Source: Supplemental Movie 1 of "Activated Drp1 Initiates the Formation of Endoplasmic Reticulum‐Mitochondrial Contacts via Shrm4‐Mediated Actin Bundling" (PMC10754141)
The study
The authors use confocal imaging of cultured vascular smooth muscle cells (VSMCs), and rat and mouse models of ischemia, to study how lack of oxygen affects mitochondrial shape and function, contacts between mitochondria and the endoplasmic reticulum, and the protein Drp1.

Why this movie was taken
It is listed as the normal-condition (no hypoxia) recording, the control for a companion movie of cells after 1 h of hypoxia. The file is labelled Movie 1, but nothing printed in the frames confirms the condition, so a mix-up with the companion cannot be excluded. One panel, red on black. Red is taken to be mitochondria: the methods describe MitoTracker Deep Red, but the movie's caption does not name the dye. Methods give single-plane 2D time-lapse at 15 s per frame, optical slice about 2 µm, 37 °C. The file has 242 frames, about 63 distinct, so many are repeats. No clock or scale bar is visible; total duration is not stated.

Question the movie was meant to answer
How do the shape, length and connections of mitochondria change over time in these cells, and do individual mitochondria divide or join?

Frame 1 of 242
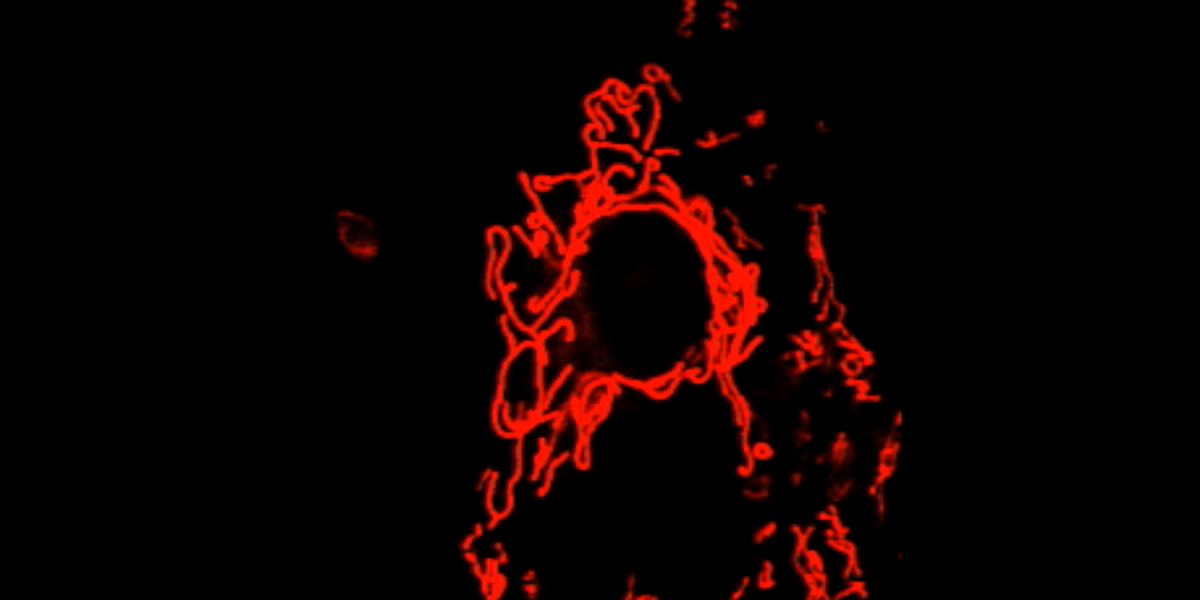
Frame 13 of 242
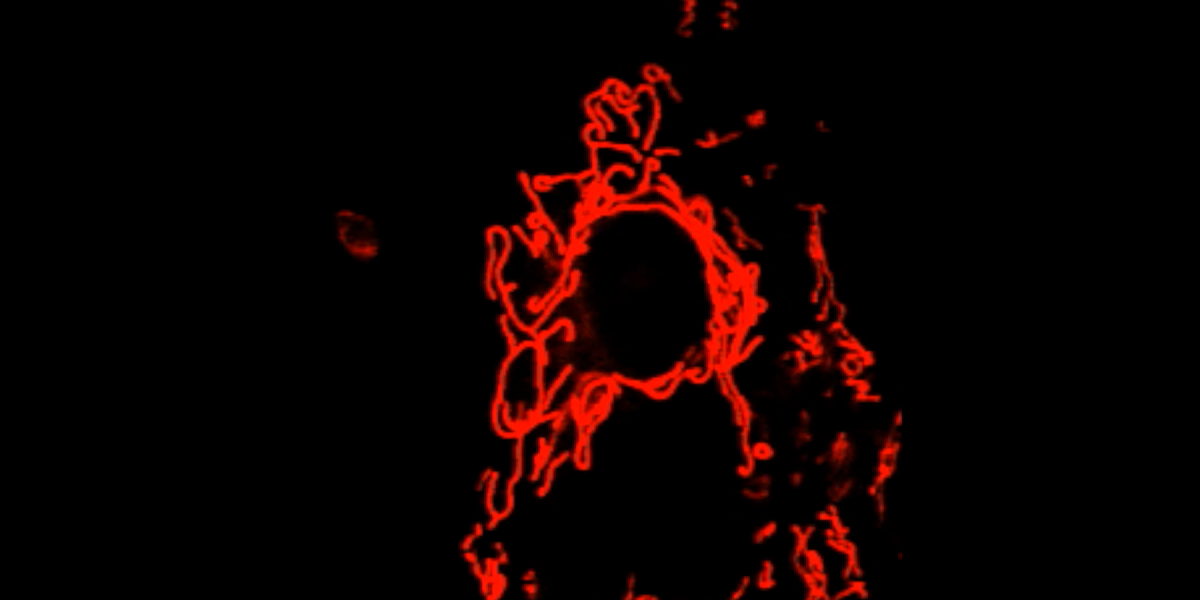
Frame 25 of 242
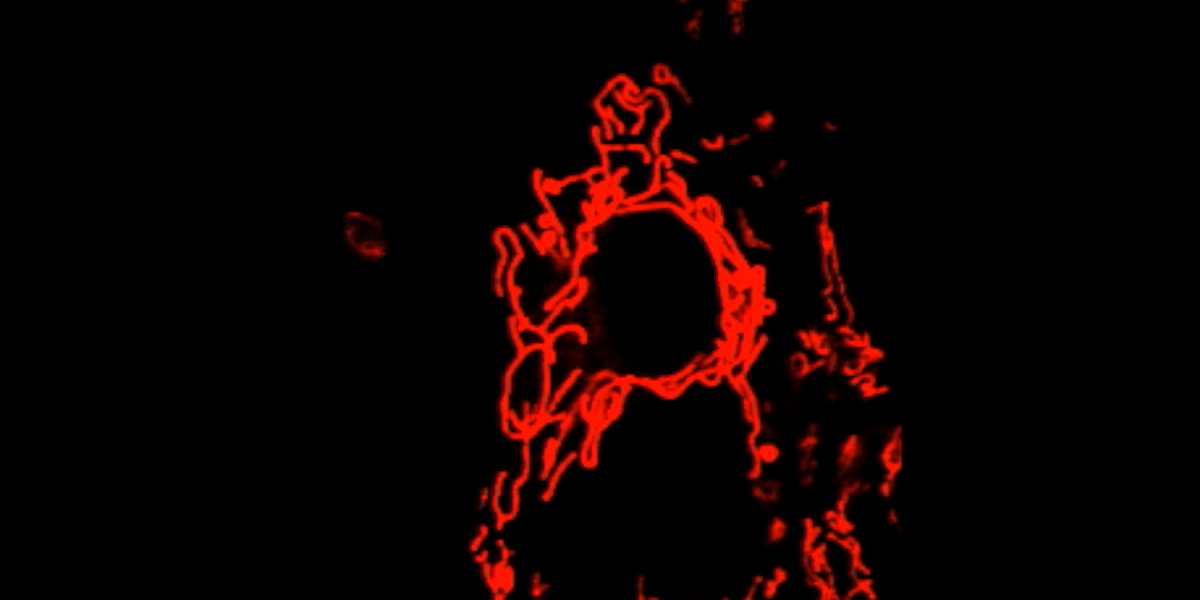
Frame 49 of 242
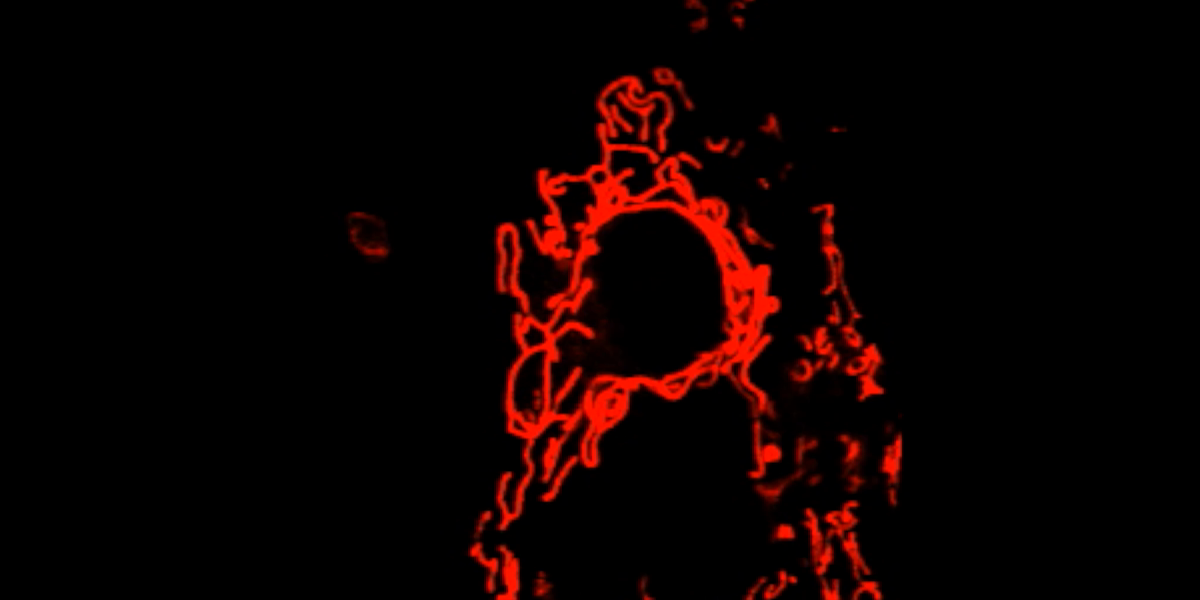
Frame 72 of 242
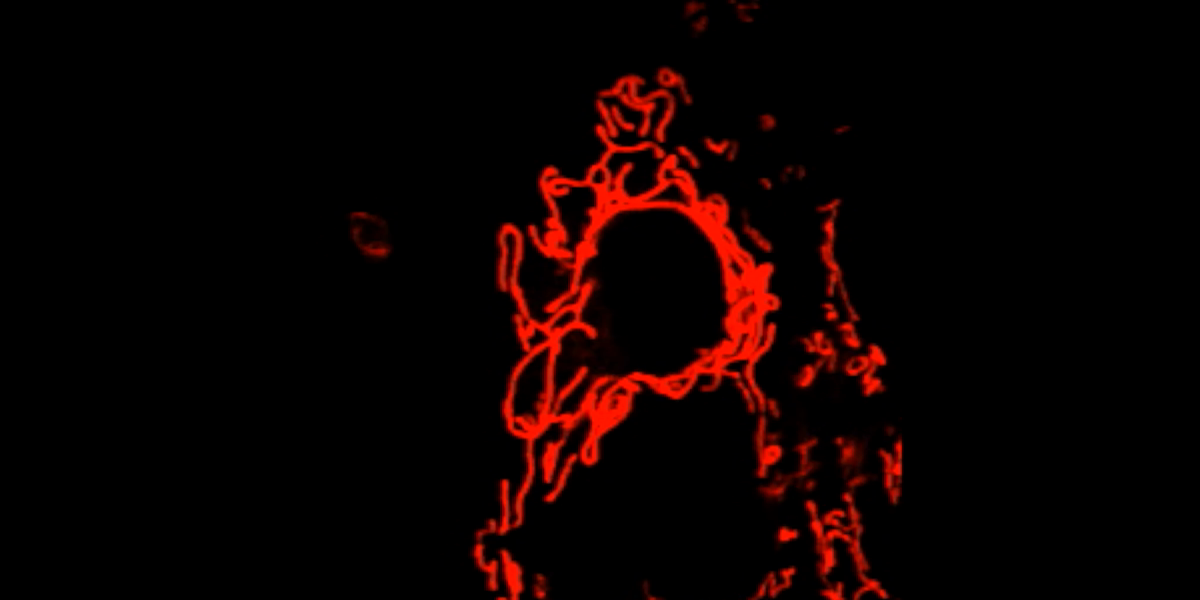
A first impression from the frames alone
Mitochondria respond unevenly in one listed control field: neighbouring pieces multiply while perinuclear tubules stay long. The frames show clumps in the neighbouring cell becoming many short rods, spots and rings, while the central cell keeps long tubules and bundles round its nucleus. The earlier count of neighbouring pieces rose from 13 at frame 1 to 27 at 187. Inference: cells or cell regions may differ in sensitivity to light, dye or stress, or in Drp1 recruitment. An uneven control could bias a comparison with hypoxia. Focus change remains a serious alternative.

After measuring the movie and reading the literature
Mitochondria break up unevenly in a control field
In one control movie, a cluster of mitochondria in the one neighbouring cell (1 of 1) separated into roughly twice as many visible pieces over about ten minutes while those round the main cell's nucleus hardly changed; outlying patches in the companion low-oxygen movie did the same, so this looks more like a difference between cell regions or depth than proof that two cells behave differently.

The deciding tests could not be run: this control has no z-stack, second normoxic field, light-dose series or Drp1 channel. What follows rests on one neighbour and one central cell.

Mitochondria divide, fuse and slide past one another. Did the neighbour's break up while the central cell's perinuclear tubules stayed long? The 242 frames hold 11 distinct images, about one minute apart judging by Fig. 1E. Single divisions cannot be followed.

In the neighbour's upper cluster (1 of 1), pieces rise at 4 of 4 segmentation settings: 6 to 10, 6 to 11, 10 to 17 and 8 to 15. The rise remains after matching brightness to the first image, and visible length does not grow. Clumps open into rods and rings. Perinuclear pieces in the central cell go 3 to 3, 5 to 5, 5 to 8 and 7 to 9. Cutting the first image artificially at three cuts per 100 pixels would have given about 13 or 23 at the two settings tested, so equal cutting would have shown, though refusion would not.

Several measurements go against a clean story. The neighbour's lower cluster is unclear: no rise at one setting, and much of another removed by brightness correction. In mid-neighbour, visible length doubles as material enters the plane. The central cell's crown fades. The whole-neighbour doubling therefore mixes separation with depth.

Is it cell or region? In the hypoxia movie, 2 of 2 outlying patches rise from 4 to 10 and 4 to 11, the central cell's own periphery 17 to 24, and perinuclear pieces 9 to 13. The patches also gain visible length. A centre-to-edge contrast thus appears in 2 of 2 movies of this assay and is not special to the control. One result resists a pure region rule: the central cell's left peripheral tubules are near flat in the control movie (7 to 7 and 13 to 11, though 10 to 14 at a high threshold), where cutting would give about 19 or 25. A cell difference is therefore not excluded, but it is unlikely to be shown by one pair. Sensitivity to light, dye or Drp1 recruitment is untested.

The paper already plots fission in normal cells, about 25 events per cell against about 60 under hypoxia; its enlarged strips leave the neighbour out. Bias in that plot is not shown. Regional heterogeneity, including under laser stress, is reviewed in PMC2680654. New here is only this within-field contrast.

Verdict: partly real, partly depth, ordinary in kind.

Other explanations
1. Depth change or tilt as main cause: about 30%. For: mid-neighbour and Movie 2 patches gain visible length, the crown fades. Against: in the upper cluster length does not rise and sharpness does not fall. Needs a z-stack, not available.
2. Dimming plus threshold as main cause: about 5% for the upper cluster, more for the lower cluster. Brightness matching leaves most of the upper rise but removes much of the lower one at threshold 130 (10 becomes 6).
3. Overlap or refusion hiding perinuclear fission: contributes. Each cut adds fewer pieces there, but matched cutting would still have shown. Refusion is untested.
4. One cell being more sensitive than the other (first reader's inference): about 10%. For: central left tubules stay near flat. Against: outlying patches in Movie 2 behave likewise, and n is 1 against 1. No dose, dye or Drp1 test.
5. Swapped movies: unlikely; Fig. 1E labels this cell Normal.

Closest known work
Nearest opened: PMC10754141 (source), same cell; fission in normal cells is already plotted per cell. Left as new: only the within-field contrast in piece counts.
PMC2680654 (opened at passages): review of regional mitochondrial heterogeneity, including under laser-induced oxidative stress. Same kind of phenomenon; different cells, no piece counts in a VSMC control.
PMC8301041 (opened at passages): perinuclear-to-peripheral protein gradients; same axis, different readout.
PMC3884171 (opened at passages): review of mitochondrial forms in vascular smooth muscle; no matching time-lapse.
PMC8161535 (opened at passages): light damage in dye-stained mitochondria, including cell collapse with MitoTracker Deep Red in cardiomyocytes; a rival, different cells and doses.
PMC13486221 and PMC3986258 (search abstracts only, not opened): peripheral fission in prion disease models; shape as predictor of fission or fusion.

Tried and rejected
242 or 63 frames as time points: only 11 distinct images. Lateral drift: rise survives registration and box shifts. Dimming: rise in the upper cluster survives brightness matching; the lower cluster's threshold-130 rise does not. Blur of image 1 does not give the late counts. Whole-neighbour total as fission: material enters the plane. Mid-neighbour: synthetic cuts reduced the count, so not used. My first report's statement that the between-cell half was unmeasured in Movie 2 is replaced by a check, which weakens the cell-difference reading. Its statement that the left tubules show no rise is narrowed: 10 to 14 at threshold 130, and 2 to 8 in a wider box.

